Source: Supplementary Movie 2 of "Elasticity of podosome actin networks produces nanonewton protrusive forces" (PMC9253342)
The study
Podosomes are submicrometre structures at the basal membrane of macrophages, with a core of actin filaments surrounded by an adhesion ring, that push on the substrate. The authors use cryo-electron tomography, image quantification and modelling to ask how their actin networks generate force.

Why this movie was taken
It is live-cell background for the tomography, made to show podosomes in a living cell. A primary human monocyte-derived macrophage, with no drug treatment mentioned, expresses Lifeact-GFP (labels F-actin; presumably the green channel) and Zyxin-mCherry (used to highlight the lateral cables around podosomes; presumably the magenta channel). The paper does not state the colour assignment. Single panel, two-colour overlay, random illumination microscopy with a 100x objective, reconstructed at 6 s intervals for 210 s (36 frames; clock printed). Scale bar 5 µm.

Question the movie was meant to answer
How are F-actin and zyxin arranged at the podosomes of a living macrophage, how are podosomes distributed in the cell, and do these patterns change over a few minutes?

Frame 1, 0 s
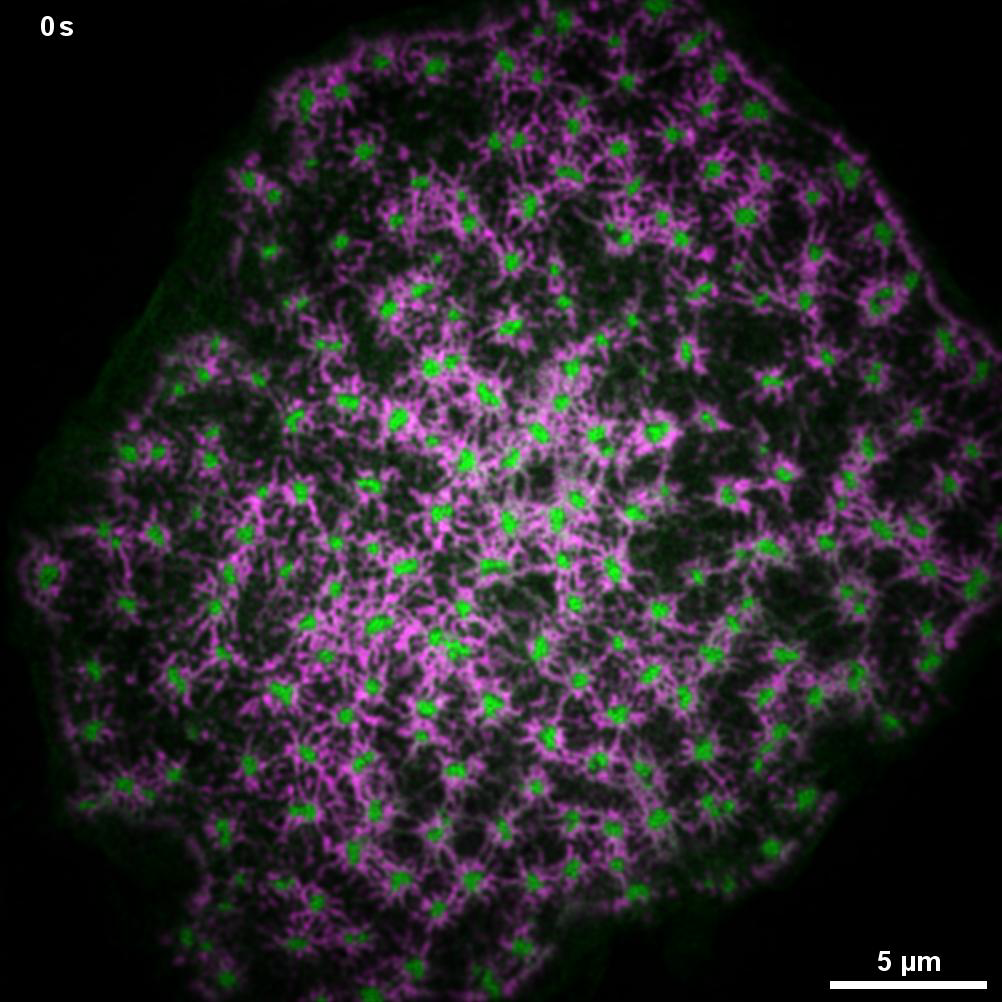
The macrophage has built a dense field of podosomes on its basal membrane. In each, as known from other work, Arp2/3-nucleated actin polymerises in a core and pushes on the substrate, while integrin-based adhesions and actin cables around it are thought to supply the counter-pull. Zyxin is a tension-sensitive protein that in dendritic cells follows the ventral filaments radiating from the core, and its pattern there survives myosin IIA inhibition (PMC6858452). Here it therefore marks the cables and probably their load, but it does not report contraction, and the movie measures no force.

Roughly 220 compact Lifeact-rich cores, each about half a micrometre across, are spread over most of the adherent surface, typically 1.2 to 1.3 micrometres from their nearest neighbour. Zyxin is weak in the cores and forms spiky, branching arrays around them, as expected if the channels are assigned as presumed. Many strands reach toward neighbouring podosomes, so the array looks like a connected mesh, densest near the cell centre, with gaps poor in both proteins. A few podosomes near the margin have a more closed zyxin ring instead. Zyxin also lines part of the cell edge, while a faint Lifeact-positive fringe on the opposite side lacks podosomes.

Some cores are elongated or paired, which could mean splitting, fusion or chance proximity. The coming 210 seconds will test whether cores and cables persist, move or turn over.

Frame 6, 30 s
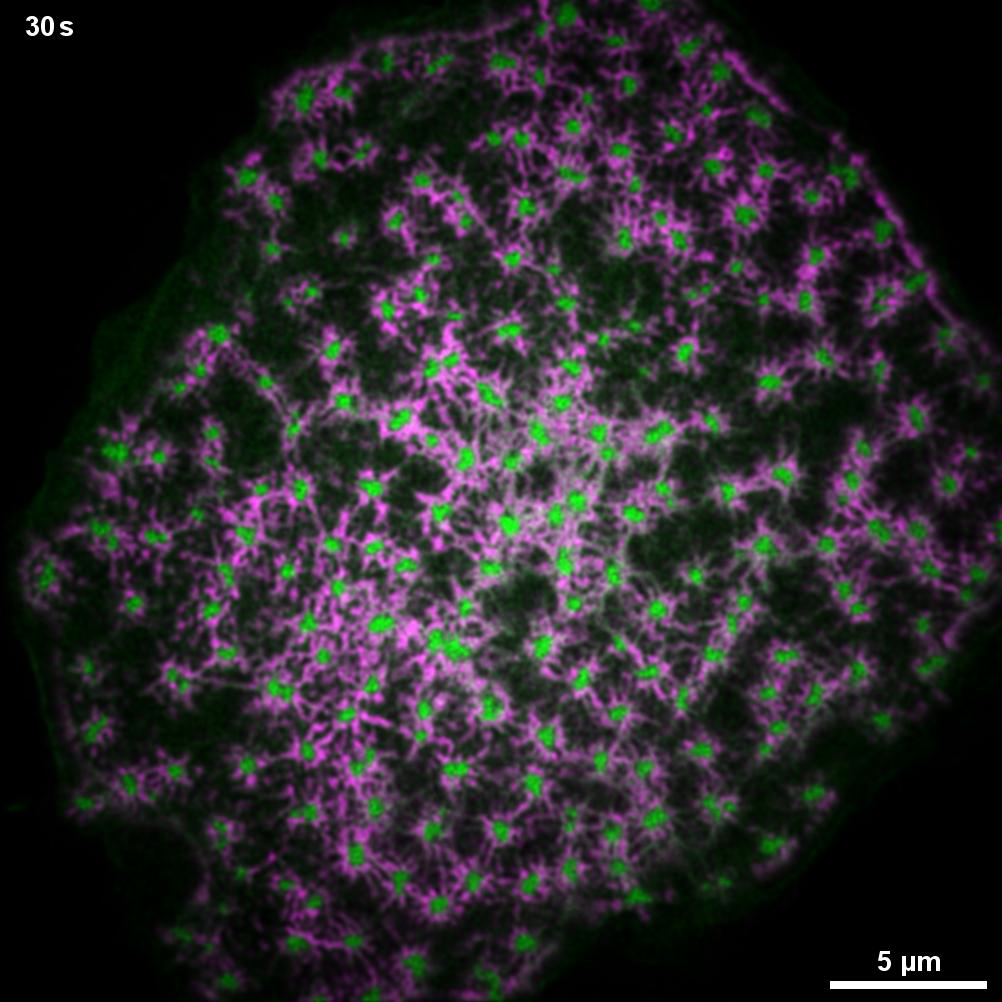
Over 30 s the macrophage keeps its podosome lattice but remodels its parts. About nine in ten Lifeact cores can be matched one to one, and these typically shift only about 0.1 µm, so most sites are stable on this timescale. Their actin content changes individually: near the fringe side, a faint core grows into a bright, compact one, while another about 4 µm away dims. Such unsynchronised changes probably reflect local shifts between polymerisation and disassembly, though axial movement of a core could contribute.

The zyxin strands rearrange somewhat more than the cores. Beside the strengthening core they align into a chain linking it to two neighbours, and zyxin-poor gaps become clearer nearby and close to the centre. Local reorganisation of the cables or of zyxin binding would explain this; tension remains unmeasured. The closed ring near the opposite margin becomes more open and spiky, so ring shape may be transient.

The podosome-free Lifeact fringe sends a thin sheet up to about a micrometre beyond its former edge within the first 20 to 30 s, suggesting actin-driven protrusion, while the zyxin-lined edge opposite largely holds.

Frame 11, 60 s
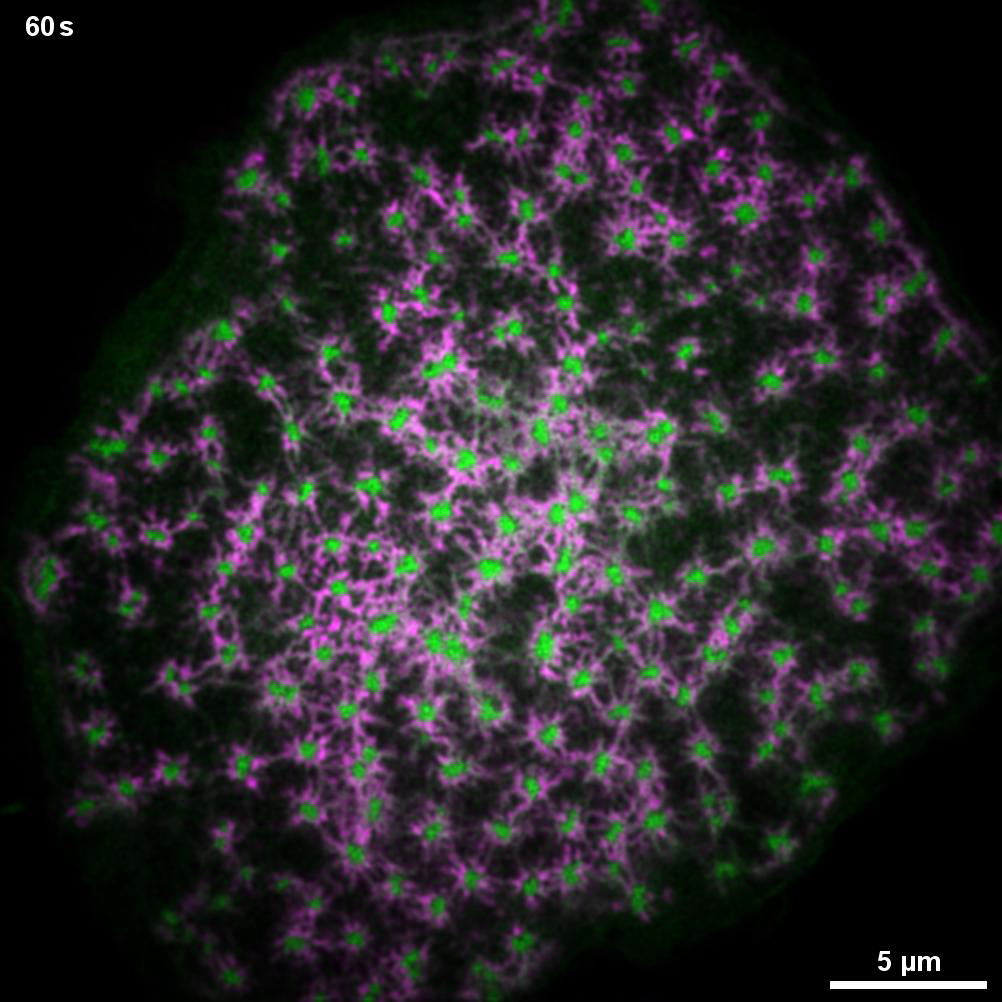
The macrophage keeps most podosome sites while individual cores grow, shrink and probably divide or merge independently, suggesting that actin assembly is balanced locally. Near the cell centre, one elongated Lifeact core fades to a faint patch and loses zyxin around it, while another about 5 µm away enlarges its bright area by half. These opposite, sustained changes argue against a focus shift across the whole field; local axial movement remains possible. Two adjacent cores near the fading one become one elongated body, and an elongated core farther out resolves into two, compatible with fusion and splitting, although each pair could simply have moved closer or apart. Behind the fringe a new core appears from 48 s where none was visible before, so podosomes are also being added at the border of the field.

The zyxin mesh still joins neighbours, but a small zyxin-poor gap opens beside the growing core, so strengthening actin does not simply bring denser zyxin. An outlying fringe-side podosome now has a more elongated core inside a clearer oval zyxin ring, so rings can also become more complete. One stretch of the opposite edge, which largely held earlier, loses nearly half its zyxin while zyxin across the cell falls only about 2%, so local release or remodelling is more likely than bleaching.

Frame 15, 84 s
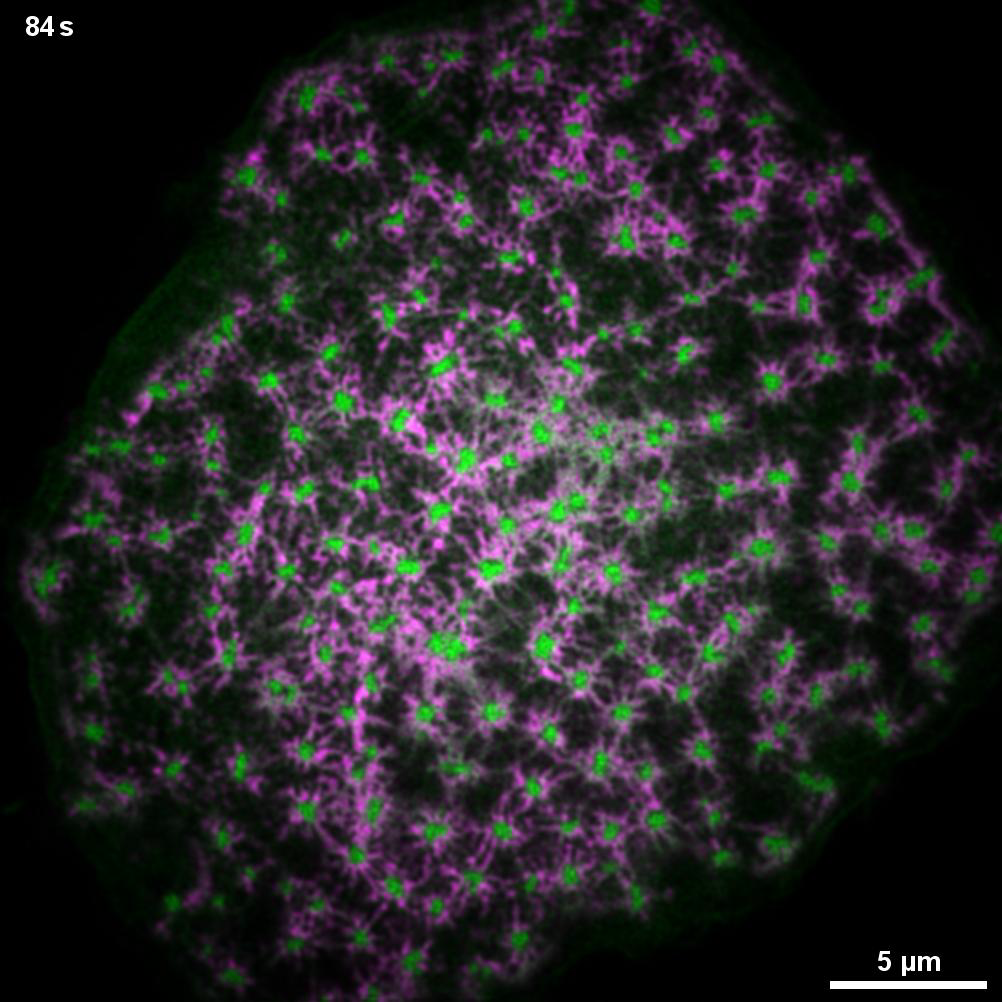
The macrophage continues to tune actin core by core, and a podosome that loses actin is not necessarily lost. Near the centre, a core that had faded to a diffuse patch gradually becomes compact and bright again at the same site, suggesting renewed polymerisation within a surviving podosome. Behind the fringe, a weak core strengthens while a neighbour about 1.6 µm away dims. Deeper in the cell, the adjacent pair draws into one larger, multilobed cluster while the elongated core beside it fades, mostly in the last 12 s. Fusion with redistribution of actin is possible, but transfer cannot be seen.

The zyxin mesh again remodels around largely fixed sites. Fine radial strands become clearer across the gap beside the cluster, perhaps cables being stretched or reorganised, and the oval ring of the outlying podosome opens again. Zyxin strengthens along part of the opposite edge, but the stretch that lost most does not recover, so edge zyxin is regulated piece by piece.

The sheet that protruded from the Lifeact fringe now draws back by up to about half a micrometre, while the podosome border behind it keeps moving outward, so the fringe narrows.

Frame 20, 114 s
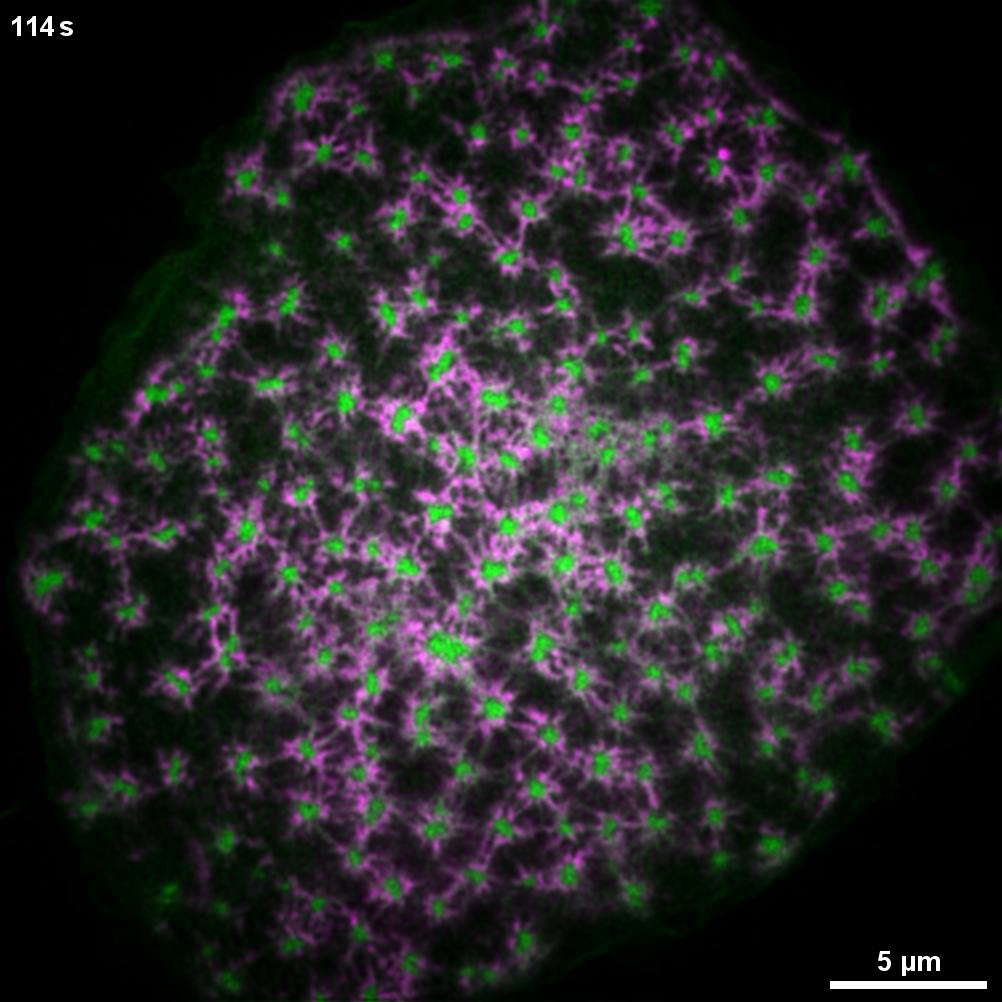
The macrophage keeps exchanging actin within a nearly fixed podosome lattice, and the large cluster near the cell centre persists as one irregular body and grows by roughly 40% in bright area, so that merger outlasts a brief encounter. About 2 µm away, a round core stretches and begins to resolve into two lobes, while farther toward the fringe an elongated core separates into two that then dim. The first looks like a budding daughter core; the second could be division followed by disassembly, or one core breaking up.

Elsewhere near the centre, a core that had been hazy becomes bright and elongated while zyxin strands thicken around it. Here actin and zyxin rise together, as expected if growing protrusive force loads the cables. Across about 200 followed podosomes the two changes are positively but loosely correlated, and roughly four in ten change in opposite directions, so coupling is common but not uniform.

A thick zyxin strand linking podosomes beyond the cluster thins late in the interval, and several gaps clear, probably through local cable remodelling, although the whole field also softens slightly at this time. The fringe edge ruffles and pushes out again by about a third to half a micrometre, so protrusion and retraction alternate there within about a minute.

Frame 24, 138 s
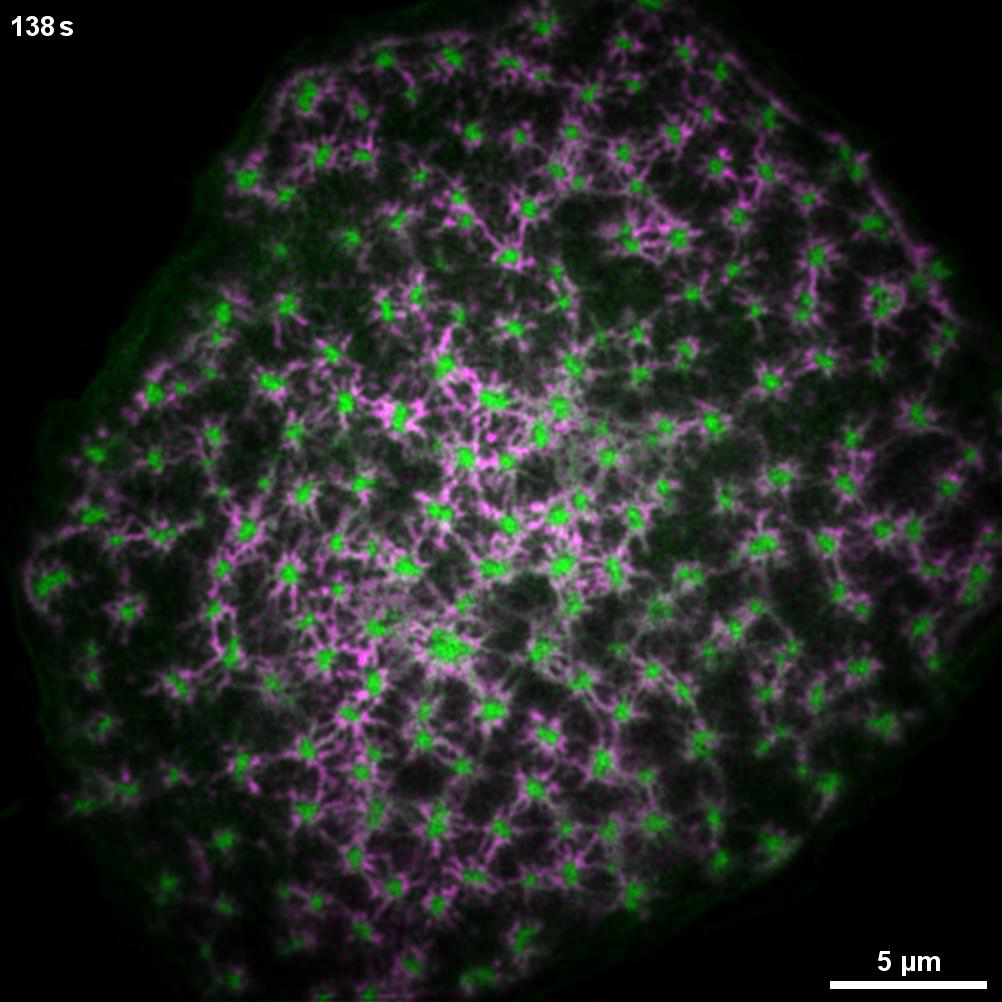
The macrophage is still turning over individual cores inside a lattice that largely holds its place, and pairs of cores resolve in both directions. Close to the persistent cluster, two touching Lifeact cores separate from roughly 0.7 to 0.9 µm, which fits fission. Two other close pairs, one toward the fringe and one toward the opposite margin, each become a single body, by fusion or by loss of one partner; the fringe-side site, which had dimmed, is bright again. Several weaker cores meanwhile fade to diffuse patches, as expected if disassembly locally outpaces polymerisation.

The cables differ in lifetime. Zyxin around the cores falls by about 10% across the cell while core Lifeact does not fall, either a cell-wide release or an imaging drift. Against that background, a V-shaped pair of strands linking three podosomes persists, while the thick sheath around an elongated core near the centre thins more than average as the core rounds up without losing Lifeact. On the other side of the cluster's gap, by contrast, a neighbouring core shrinks by about a quarter and its zyxin falls with it. A compact zyxin spot without an obvious core appears among central podosomes late in the interval, while an older one near the zyxin-lined edge dims by about a quarter; these may be cable junctions or zyxin aggregates.

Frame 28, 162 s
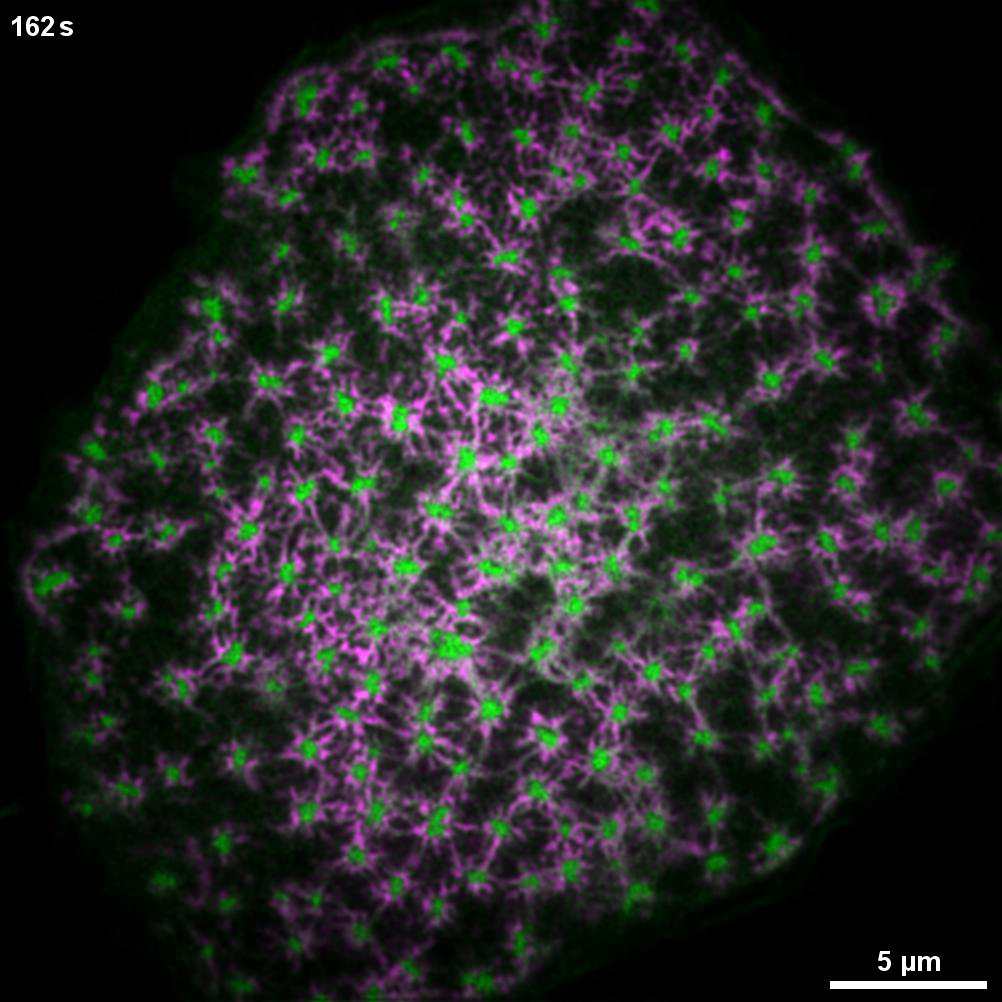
The macrophage continues to redistribute actin between neighbouring podosomes without moving most of the lattice. Near the centre, a large Lifeact core shrinks, mostly in the first half of the interval, while one about 1.3 µm away sharpens into a bright, compact core. The pair may compete for actin or regulators, or simply run independent cycles. Farther out, a core that was already diffuse fades almost completely, probably through disassembly. The large cluster survives as one body but loses about a third of its bright Lifeact area, so even a merged core sheds actin. Across the gap beside it, the core that had shrunk enlarges again and regains zyxin, another sign that actin and cables rise and fall together at single podosomes.

Zyxin around the podosomes recovers by about 7% across the cell, which fits a reversible change or imaging drift better than bleaching. The mesh becomes finer between central podosomes, and small differences in focus could exaggerate that texture. A thick zyxin sheath thins late around a core that stays bright, so zyxin can fall without actin loss. The long-lived V loses much of one arm, whereas the coreless zyxin spot persists throughout.

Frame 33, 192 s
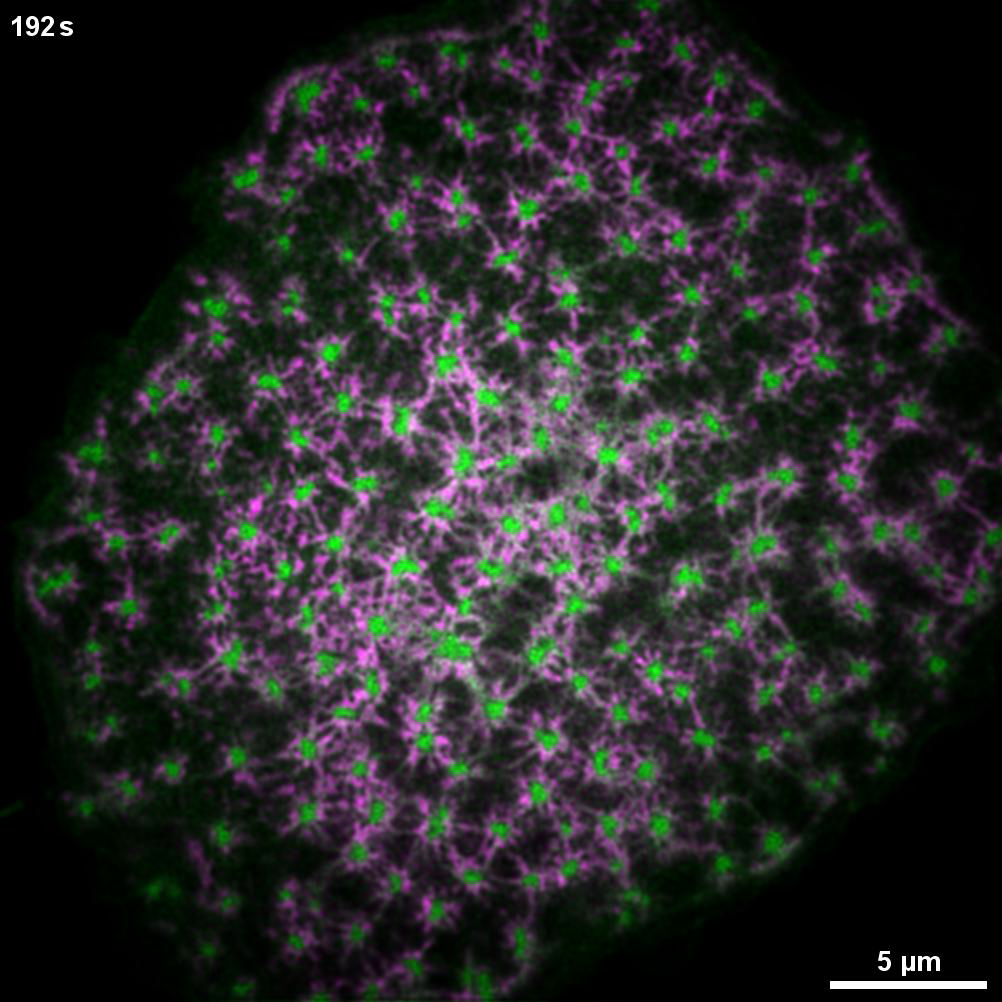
The macrophage now opens new gaps in its zyxin mesh while most surrounding cores stay in place. Near the zyxin-lined margin, a gap about 2 µm long, poor in both Lifeact and zyxin, widens progressively through the interval and is framed by persisting podosomes. Local cable release could open it; so could a vesicle or membrane lifting off the substrate, which this view cannot distinguish. A smaller gap opens among central podosomes as fine strands there disappear.

Actin recovery is again local. Toward the fringe, two diffuse cores become compact, and beyond the central gaps a paired core condenses into one body as its zyxin spikes strengthen, by fusion or loss of one lobe. Nearer the opposite margin other cores fade, one of them together with about two fifths of its surrounding zyxin. Behind the fringe, a weak podosome that had been dimming disappears, so some sites are lost as well as emptied and refilled. The large cluster persists.

The coreless zyxin spot seen earlier is no longer distinct, so it was long-lived but not permanent. Edge zyxin breaks up along one stretch and thickens along another, favouring local remodelling over bleaching.

